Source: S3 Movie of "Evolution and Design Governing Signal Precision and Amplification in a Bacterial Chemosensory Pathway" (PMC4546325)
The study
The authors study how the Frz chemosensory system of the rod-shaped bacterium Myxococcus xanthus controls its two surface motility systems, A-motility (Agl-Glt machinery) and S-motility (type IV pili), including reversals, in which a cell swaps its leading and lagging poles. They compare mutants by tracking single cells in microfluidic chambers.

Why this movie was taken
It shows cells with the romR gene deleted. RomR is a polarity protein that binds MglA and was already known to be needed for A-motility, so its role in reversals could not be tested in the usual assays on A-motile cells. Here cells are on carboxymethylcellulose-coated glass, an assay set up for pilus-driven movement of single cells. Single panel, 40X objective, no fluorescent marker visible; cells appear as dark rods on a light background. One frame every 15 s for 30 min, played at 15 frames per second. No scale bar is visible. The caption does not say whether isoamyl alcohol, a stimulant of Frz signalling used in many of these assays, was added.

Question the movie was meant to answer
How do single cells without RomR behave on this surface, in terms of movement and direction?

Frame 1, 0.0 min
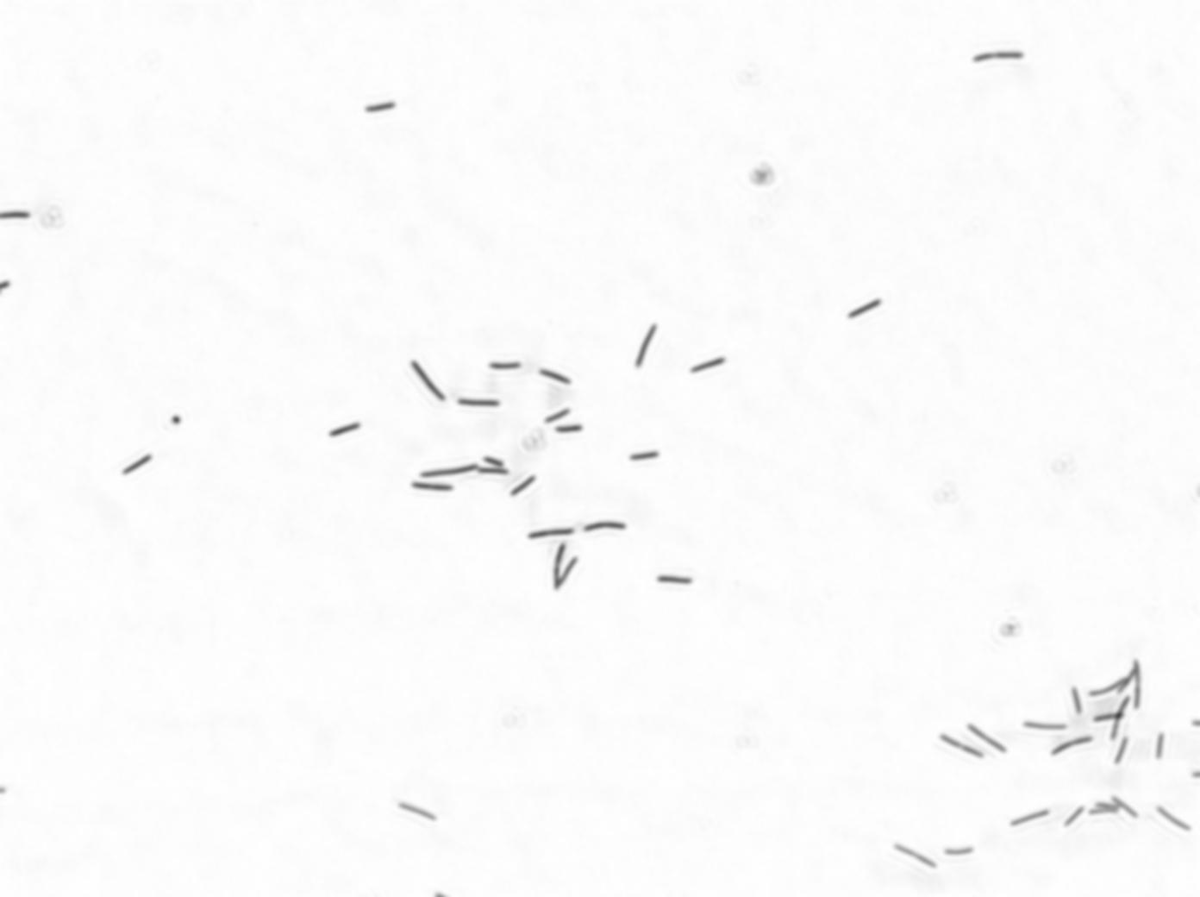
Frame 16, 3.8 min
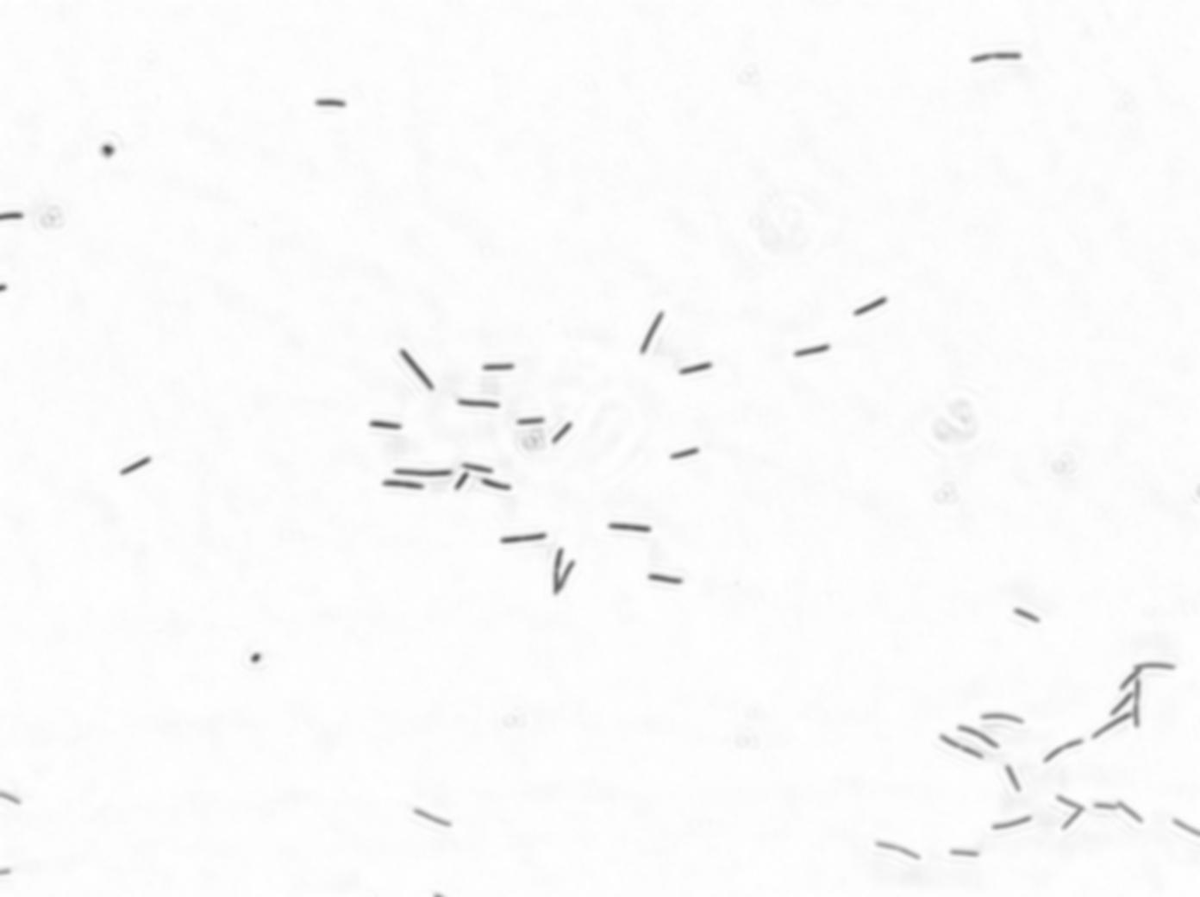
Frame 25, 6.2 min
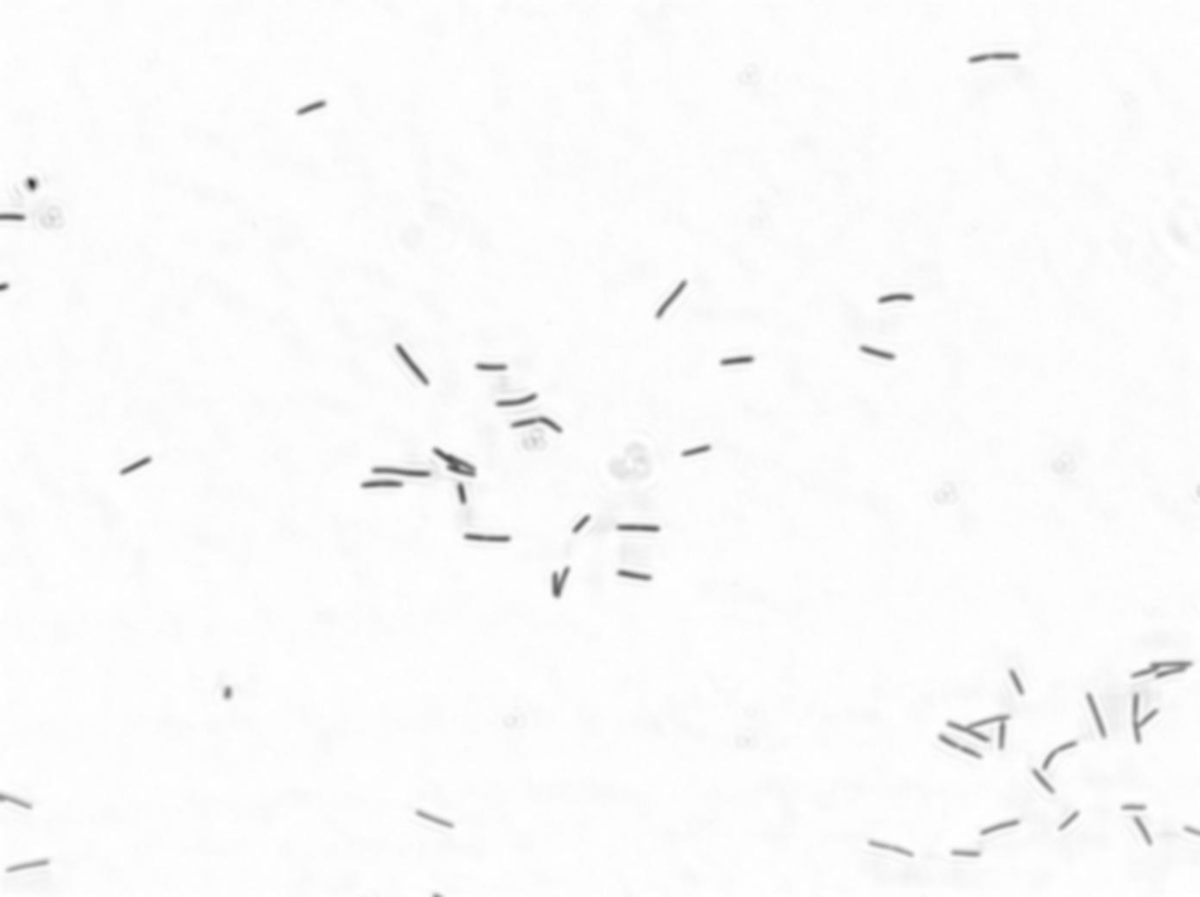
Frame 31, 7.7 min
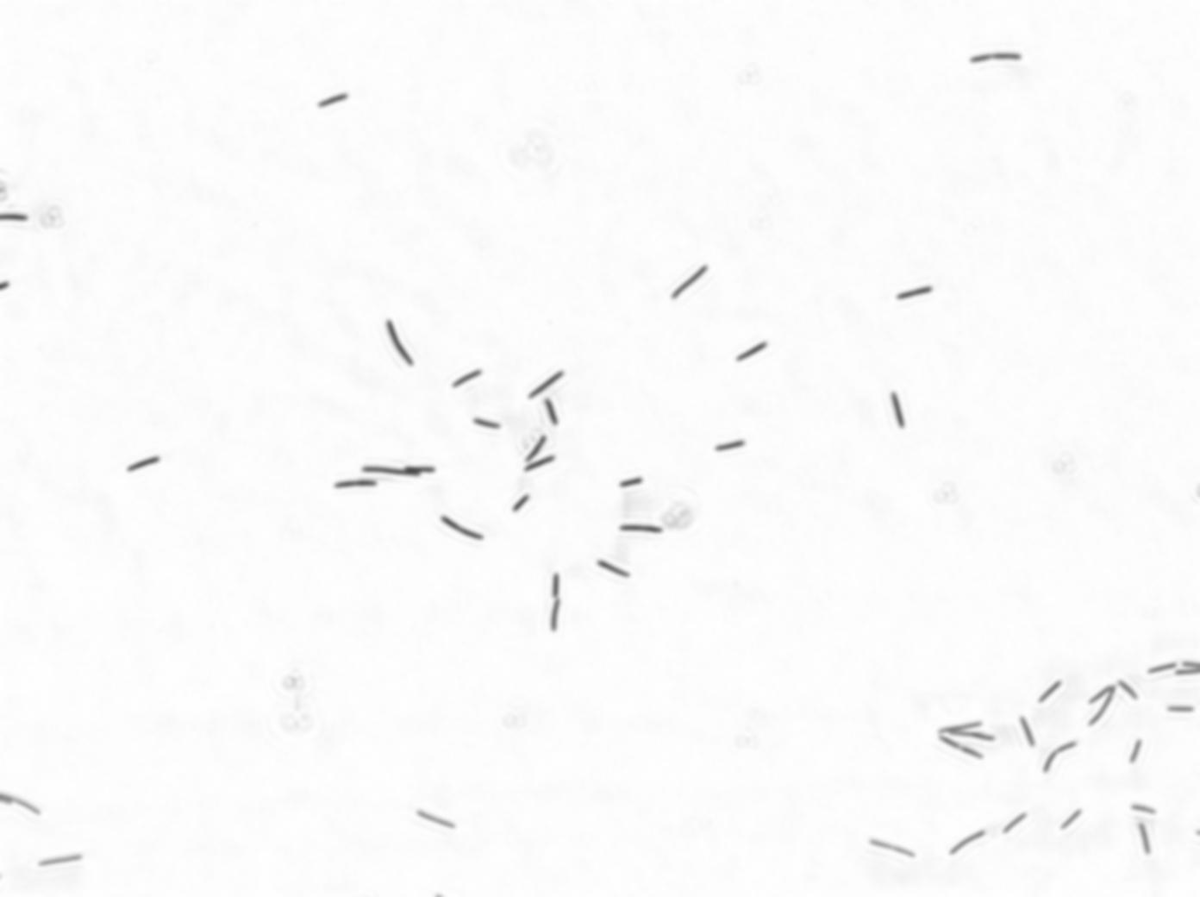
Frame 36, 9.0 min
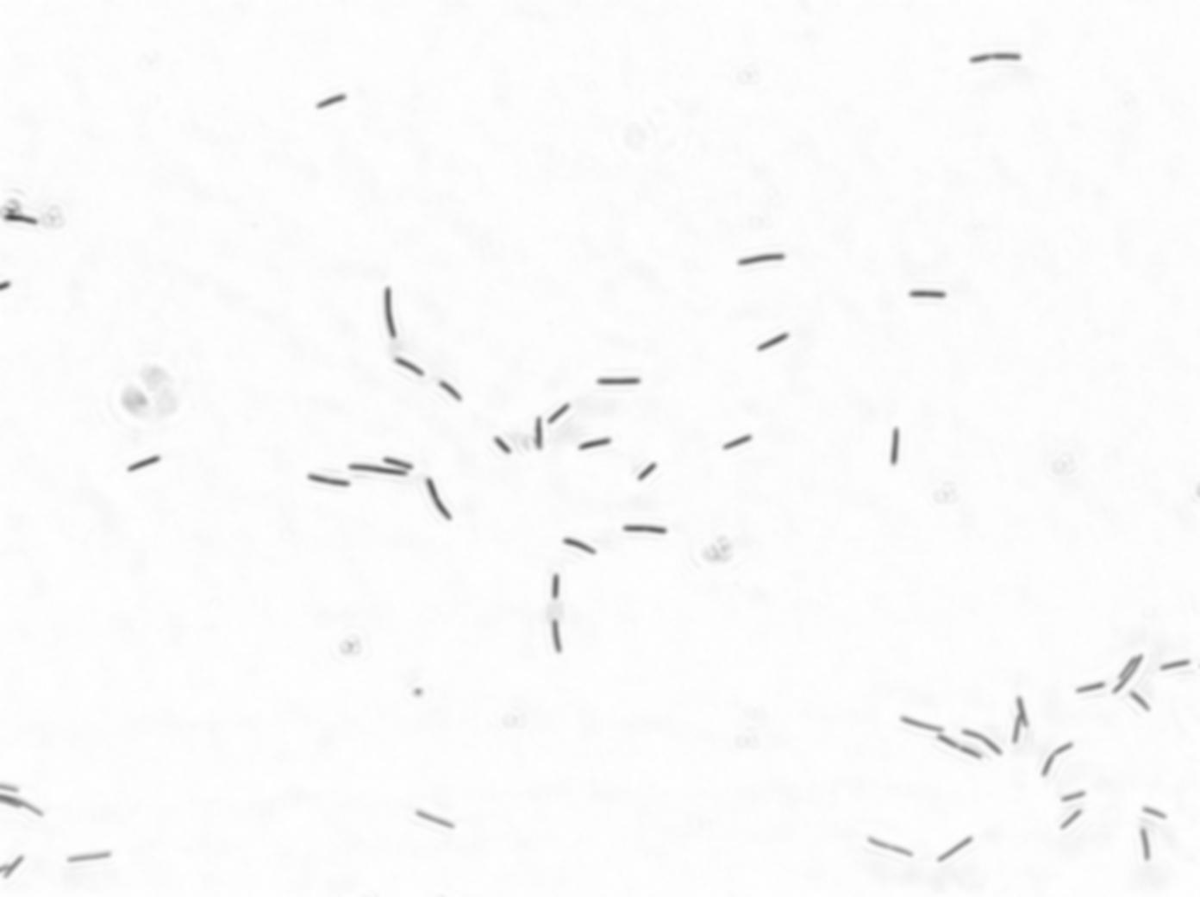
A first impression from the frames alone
Without RomR, pilus-driven travel persists but back-outs almost vanish; heading changes come from pole-first turning. Frames show many multi-length runs, U-turns and neighbour crossings in which the same end stays in front. Only a few cells slide back along their path (about 6.2-7.7, 17.4-19.0 and 26.9-28 min). The notes' tracking gives about 0.01 back-outs per cell-minute, against 0.25-0.28 in the study's wild-type and aglQ movies, at roughly similar speeds. Reduced motility alone therefore does not easily explain the loss. Inference: RomR acts in the pole switch itself, in the pilus system too, beyond its known role in A-motility. Caveats: isoamyl alcohol is not stated for this movie and there is no pole marker.

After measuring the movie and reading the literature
Cells without RomR travel but rarely back up
In this movie only 8 of 97 tracks of moving Myxococcus cells lacking the polarity protein RomR ever slid backwards, although they moved at near-normal speed, which is what the source paper itself reports and plots.

Two limits first. The two control movies had 0.15% isoamyl alcohol, a stimulant of reversals, and the romR caption does not state a dose; a matched control cannot be run here. There is also only one romR movie and no pole marker in it.

Myxococcus cells normally change direction by swapping front and back, so that a cell slides back along its path. The first reader saw that cells without RomR travel but seldom do this, and turn pole-first instead. The first part is sound: 8 of 97 romR tracks contain a back-out, against 73 of 85 in aglQ and 31 of 44 in wild type. The rates are 0.022, 0.40 and 0.29/min at similar median speeds. The gap is widest in fast tracks (1 of 52, 57 of 60, 24 of 28) and absent in slow ones (2 of 18, 1 of 6, 0 of 4), so the claim is limited to cells that move well. The tracker is not blind: with detections played forward then backward it found the false reversal in 66 of 66, 52 of 54 and 15 of 16 eligible tracks. I viewed all 15 romR events; some are real slides, others are contacts, pivots or a cell settling.

The turning half must be narrowed. Pole-first turns exist, but their share of 3-minute windows in romR (18/183) equals aglQ (17/172). It exceeds wild type (1/51), which speaks against saying turning is simply unchanged; the controls disagree and some romR turns are link swaps.

That RomR acts in the pole switch is inferred, and these movies cannot show it: without alcohol even wild type averages only about 3.7 reversals/h, not far above the 1.3-1.8/h here by another score. The paper closes the gap with its own data. At 0.10% alcohol FrzS-YFP pole swapping is nearly abolished in romR (n=31), and with Frz locked on and no alcohol, removing RomR takes reversals from about 48/h to near zero (n=65).

All of this is the paper's own result. It cites this very movie for normal speed, reports the loss of reversals, and proposes RomR as a central output (model in Fig 8). A later study gives the same phenotype in methylcellulose, and earlier work tied RomR to Frz-driven switching. What is left as new is a weak turning count. The finding is real, mostly read correctly, and already in print.

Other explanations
1. Unmatched stimulus (S3 without isoamyl alcohol): not excluded. In Fig 7B WT without alcohol averages about 3.7/h against 17.7 at 0.15%; romR here is 1.3/h (wide) to 1.8/h (strict) by a different score. About 40% likely to make part of the movie contrast; cannot explain Figs 4C and 6C. 
2. Weak motility hides back-outs: against, fast romR tracks back up in 1 of 52. It does apply to slow tracks, where no strain differs. Under 3% overall. 
3. Tracking misses them: against, fold control 66 of 66. Under 3%; double reversals within 15 s stay unseen. 
4. Turning replaces reversing: against, equal to aglQ (18/183, 17/172); for, more than WT (1/51). About 15%. 
5. Residual romR events are stick-slip, contact or pivot rather than pole switches: for, several look so and S9 Fig shows stick-slip without FrzS switching. About 50%, untestable without a marker.

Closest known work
Nearest: PMC4546325, the source (opened): same strain, movie and conclusion. Left as new: only the turning counts, which are weak. 
PMC9481161 (passages opened): in 1% methylcellulose, cells with little MglA-GTP, citing the romR and romX mutants, move by pili at WT speed with fewer reversals; same phenotype, another assay. 
PMC3441718 (passages opened): RomR links FrzZ to MglA/MglB; romR D53N moves but does not reverse, D53E hyper-reverses even without frzZ; other alleles. 
PMC3420945 (opened): RomR acts in both motility systems downstream of Frz; romR swarms poorly in groups on soft agar, while single cells here travel well. 
PMC4731782 (opened, search words gave no match): not used as evidence.

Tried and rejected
Slow movement as cause: rejected for fast and middle tracks; slow tracks show no contrast. Tracking blindness: rejected by the fold control in all three movies (the first version had no eligible WT track; rerun). Threshold (0.15, 0.25, 0.4) and linking: varied, contrast persists. Turning as a substitute: not supported against aglQ, but WT turned less, so not closed. WT panel is only 487 px wide and its rate moves with linking and shape filter (0.16-0.33/min).

